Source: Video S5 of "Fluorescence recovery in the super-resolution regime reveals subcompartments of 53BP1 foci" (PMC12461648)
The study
The authors combine fluorescence recovery after photobleaching (FRAP) with lattice structured illumination microscopy to study foci of the DNA repair protein 53BP1 in living human hTERT-RPE1 cells.

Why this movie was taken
It is one of the FRAP recordings of individual 53BP1 foci in cells without drug treatment. EGFP (green) is fused to 53BP1 at its endogenous gene, so green shows where 53BP1 is. The focus marked by the red arrow was bleached at 5 s (473 nm laser, 0.5 s); the other foci were not the target. The file shows the same cells in successive parts, starting with unprocessed images and ending with diSIM-processed images (dual iterative SIM, about 60 nm lateral resolution); the enlargement differs between parts and the clock is expected to restart. Whether there is any other part in between is unsure. Images about 5 s apart; printed clock from 0 s to 122 s. Scale bar 10 µm.

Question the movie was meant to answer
How does the 53BP1-EGFP signal return in the bleached focus, in space and time, and does the focus change in shape or position?

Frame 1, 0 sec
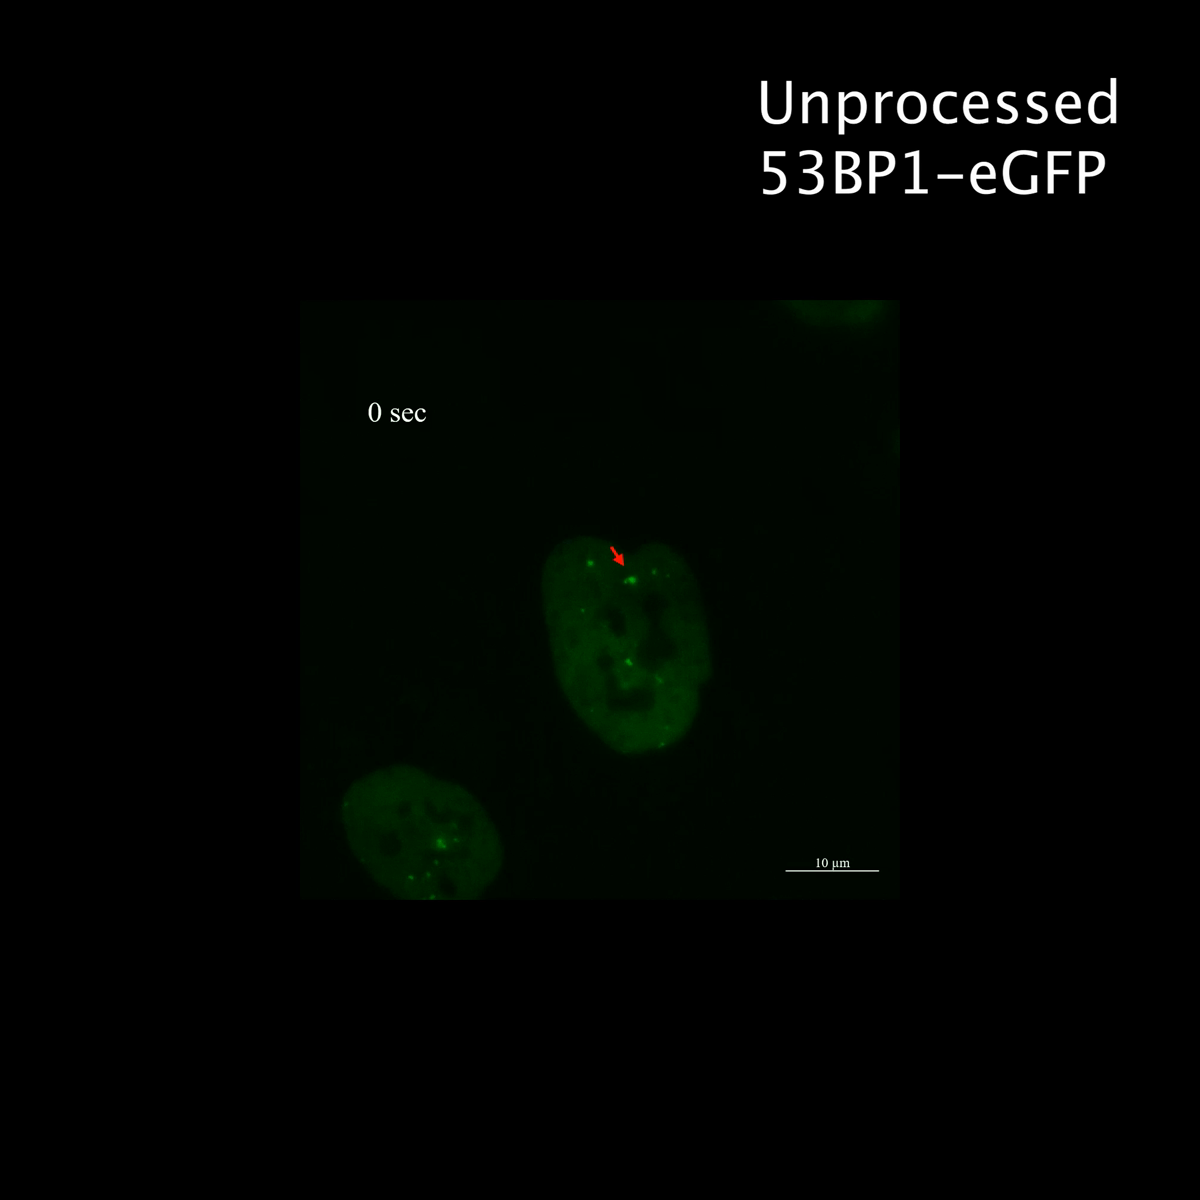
53BP1 is splitting its time between two pools in these undrugged epithelial nuclei: a large one spread through the nucleoplasm and a small one concentrated at foci on chromatin. Because EGFP sits on the endogenous gene, the even nuclear haze and the handful of bright puncta report 53BP1 at natural levels, while the dark holes, probably nucleoli, contain little of it.

From other work, a double-strand break triggers ATM signalling, and RNF8 and RNF168 then ubiquitinate the surrounding histones. 53BP1 dimers or oligomers read H2AK15ub together with H4K20me2, gather over the flanking chromatin, and recruit factors that restrain end resection. With no drug added, these foci probably mark spontaneous damage or lesions inherited from replication stress, though 53BP1 alone cannot tell which.

The arrowed focus, near the indentation of the central nucleus, is still unbleached and looks uneven, a bright body with a fainter lobe beside it; whether these are separate domains is unclear without the processed images. Bleaching will darken its EGFP without removing the protein, so any returning signal must come from unbleached 53BP1 exchanging in. The speed and pattern of that return will test how tightly 53BP1 is held, and the neighbouring foci and second nucleus serve as unbleached references.

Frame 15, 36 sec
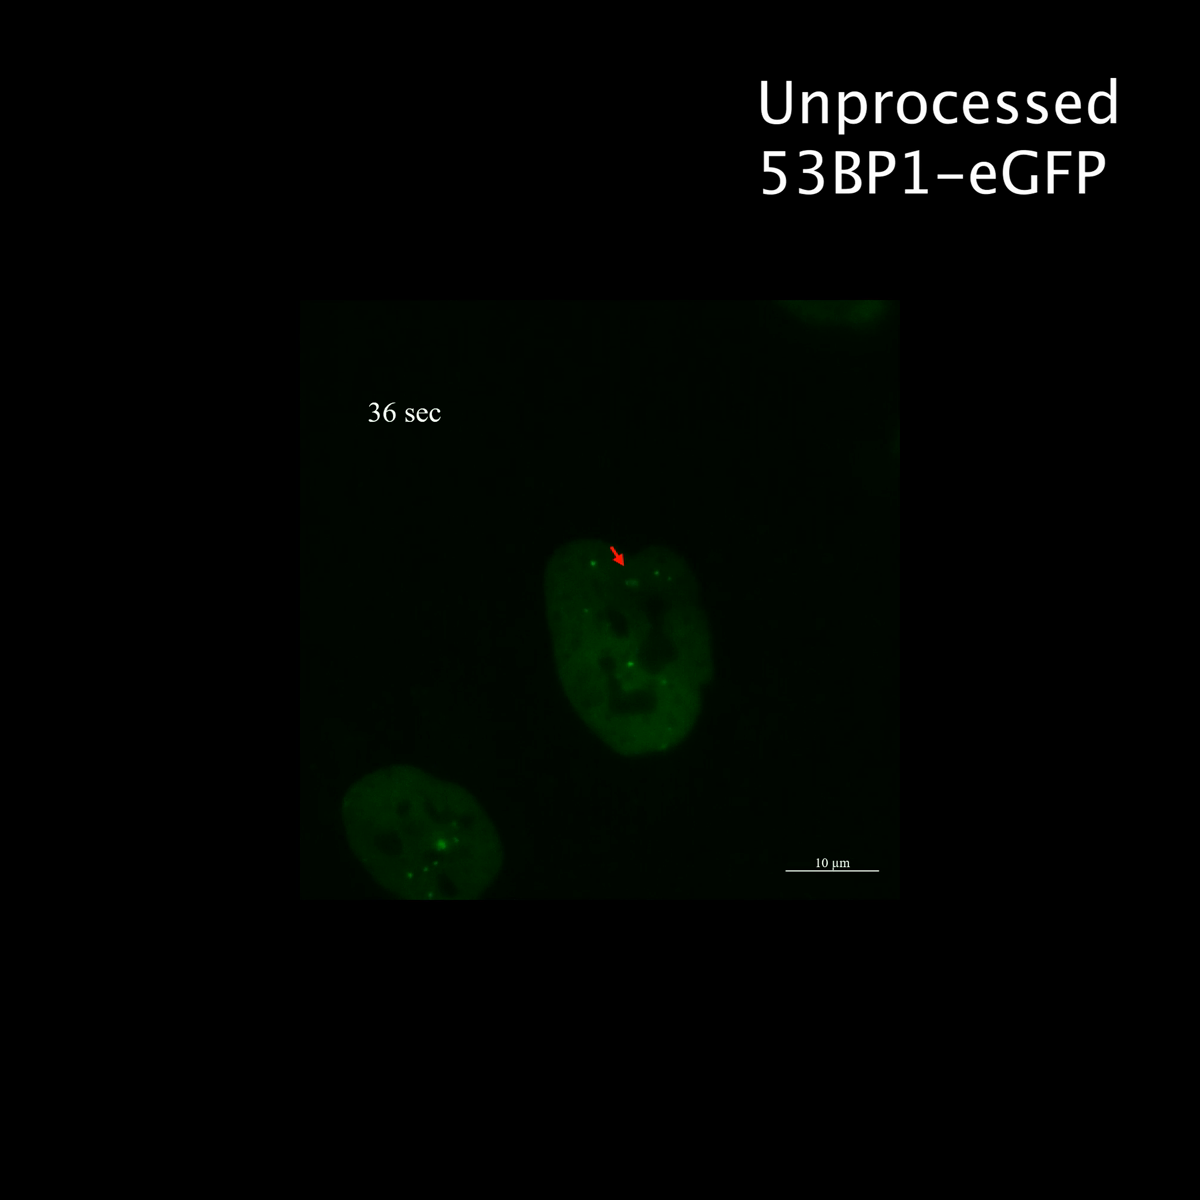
53BP1 is exchanging at the bleached focus: unbleached molecules from the nucleoplasm are reoccupying chromatin sites as darkened ones leave. The arrowed focus has lost its signal at 5 s, but a trace of 53BP1 is back at 10 s (about 7% of the starting excess over the haze). It reaches about 15% at 15 s and 31% at 36 s, when the focus is a weak, short bar. New synthesis and EGFP maturation would be too slow to explain this; reversible EGFP dark states could contribute slightly.

The bleach also darkens free 53BP1 around the focus: 1–2 µm away the haze falls to about 60% at 5 s and is back to about 85% by 36 s. The nearby pool therefore has to refill while the focus does, so the earliest return partly reflects diffusion, perhaps slowed by oligomers, as well as binding and release.

The signal reappears at the original site relative to neighbouring foci, so the modified chromatin that holds 53BP1 probably persisted through the bleach. The bar's uneven outline hints that more than one part is refilling. Neighbouring foci remain visible, so the focus loss itself was local.

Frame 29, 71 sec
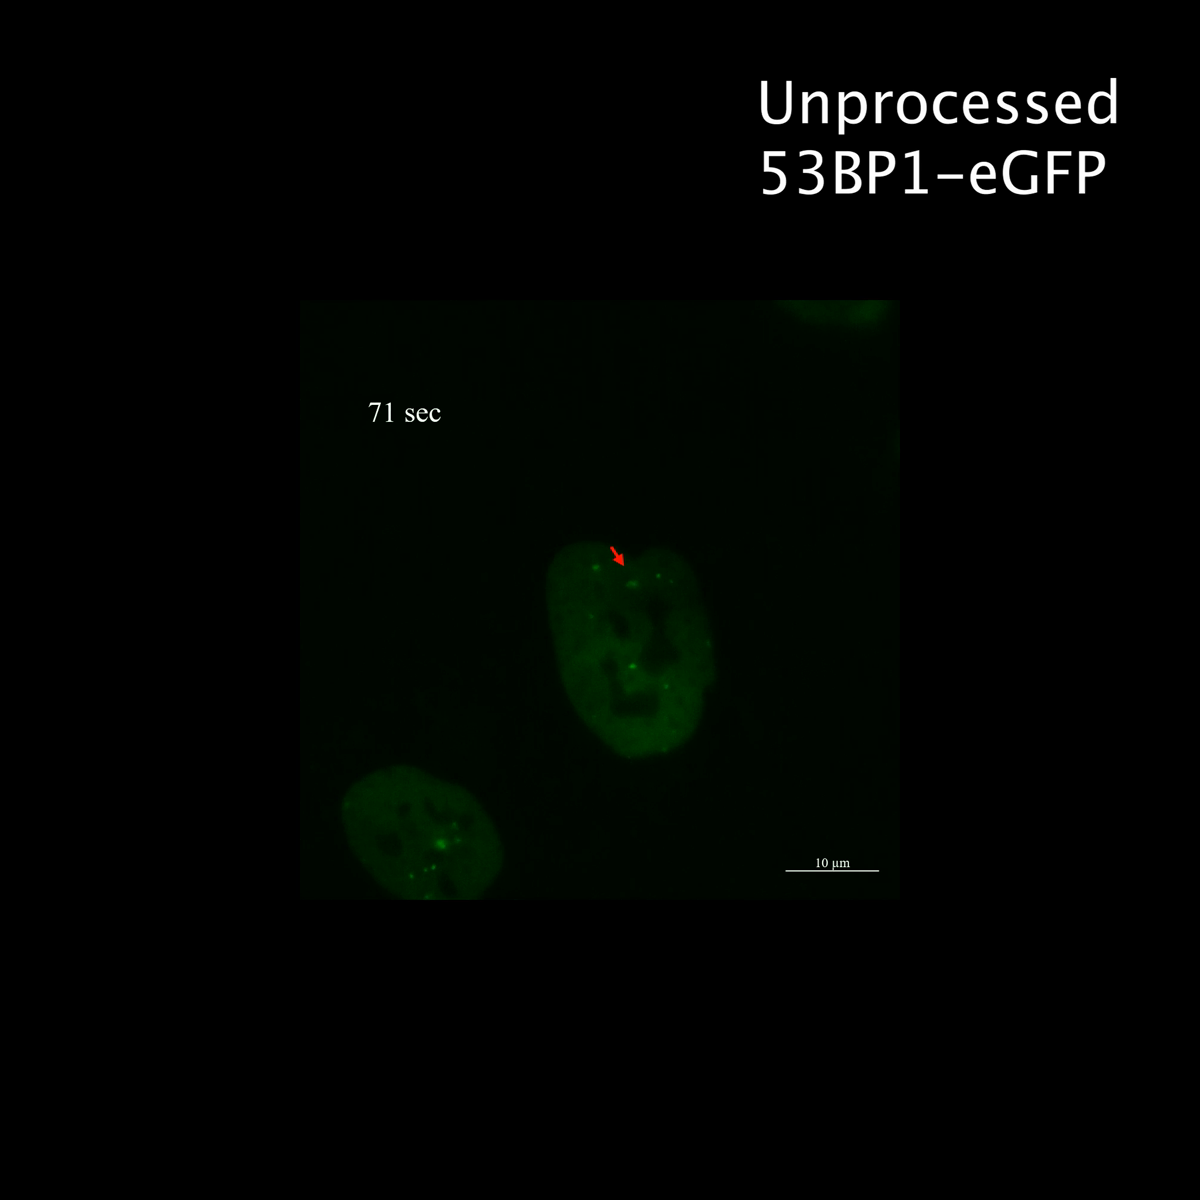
53BP1 keeps exchanging at the bleached site, and the focus is refilling gradually rather than in a burst. The arrowed bar strengthens modestly between 36 and 71 s and is now clearer against the nuclear haze, with a more compact, roughly wedge-shaped bright part. More than a minute after bleaching, some binding sites probably still hold darkened 53BP1, though the recovered fraction cannot be judged by eye.

The changed outline could mean that one part of the focus refills faster, that its chromatin rearranges, or that it tilts relative to the focal plane. The last is a real concern: an unbleached focus on the left shoulder of the same nucleus dims, and a faint spot appears at its right edge by 66 to 71 s. The central nucleus and most of its foci also shift together by a few tenths of a micrometre while the second nucleus stays put, so the bleached focus's small displacement is probably mostly whole-nucleus movement.

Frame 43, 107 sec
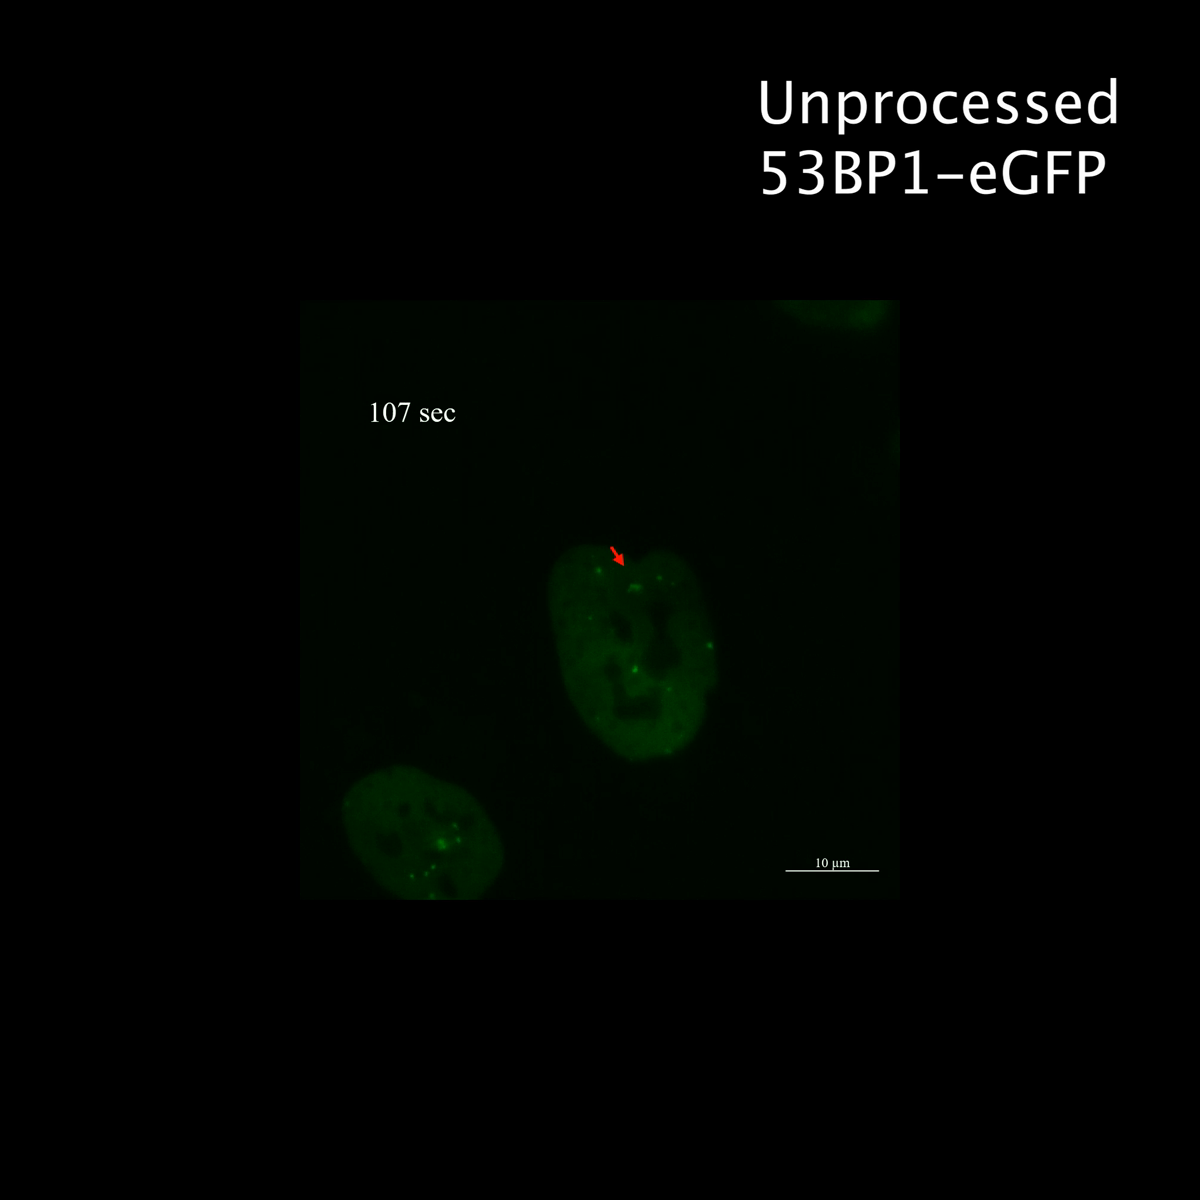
53BP1 is still accumulating in the bleached focus, with no slowing obvious over this interval: its excess over the haze rises from about 40% of the starting value at 71 s to about 52% at 107 s, at least as much as in the 36 s before. The nearest unbleached foci lose a little signal meanwhile, so the gain is not a general brightening. Continued slow return fits a range of residence times, with some darkened 53BP1 still leaving its sites.

The refilled region now reads as a short, arched band rather than a compact wedge, an outline that recurs from about 81 s onward. The returning 53BP1 is probably occupying several adjoining patches of modified chromatin, although a changing tilt of the focus could produce the same arch.

The focus moves by roughly half a micrometre in the same direction as its neighbours and the nuclear outline, while the second nucleus stays put, so its displacement is carried by the nucleus. The spot at the right nuclear edge has become a distinct focus. Nuclear rotation or a shift in height probably brought it into the focal plane, though new 53BP1 recruitment there cannot be excluded.

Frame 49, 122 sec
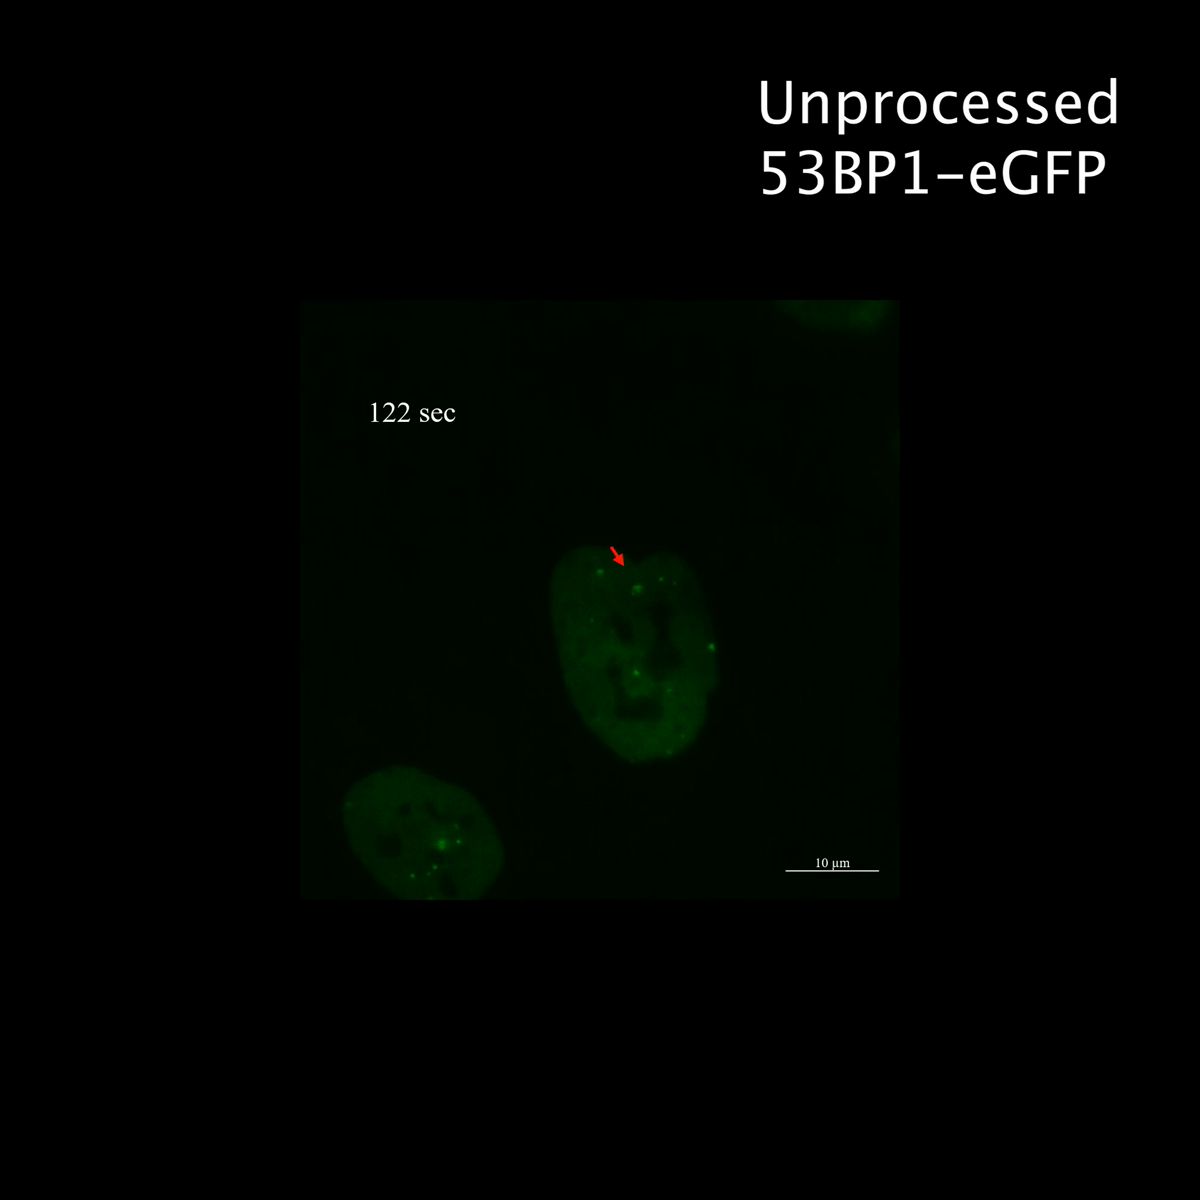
By the end of this raw recording, nearly two minutes after the bleach, 53BP1 has clearly reoccupied the target focus, but these last 15 s add little obvious signal. That fits a mixed population at the damaged chromatin: some 53BP1 exchanges within tens of seconds, while some is probably held longer. A true immobile fraction would need intensities corrected for acquisition bleaching.

The refilled focus keeps its arched outline through 117 s, then looks more compact at 122 s, with a bright core and fainter material beside it. One frame cannot separate chromatin folding from tilt or a change in focal height. Small unbleached foci on the left side of this nucleus and in the second nucleus also weaken, so the outline change need not be a consequence of bleaching. The target and its neighbours drift together by about a quarter of a micrometre, again pointing to whole-nucleus motion, while the right-edge focus persists.

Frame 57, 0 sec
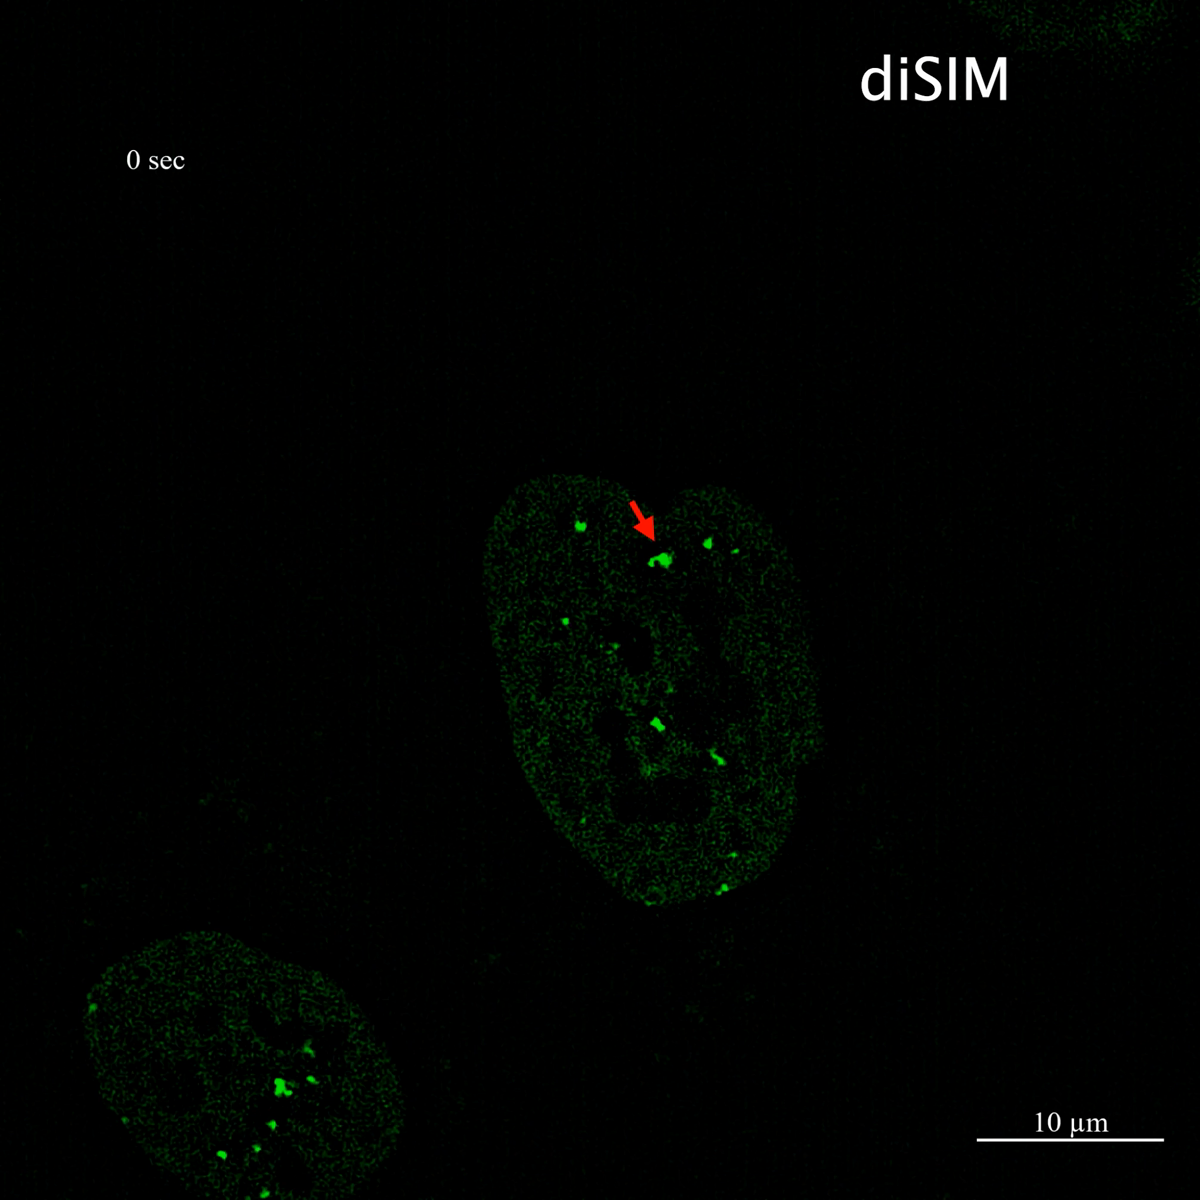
The system has not moved forward here: the clock has restarted, and this is the same pre-bleach moment with finer detail, so the bright target focus is not further recovery. 53BP1 in the arrowed focus occupies a broad body joined by a narrow curved bridge to a smaller lobe, spanning a little over 1 µm. This settles the earlier doubt, since the two parts are connected, at least in this plane.

The arch seen late in recovery therefore resembles the original layout, which favours 53BP1 refilling a surviving chromatin scaffold over the remodelling suggested earlier. Several unbleached foci are also elongated or lobed, including a cluster in the second nucleus, so the irregular form is not unique to the target. In other work, 53BP1 foci consist of nanodomains matching folded chromatin domains; these lobes may be similar. The grainy nucleoplasm could partly reflect reconstruction noise, so its specks should not be read as 53BP1 assemblies.

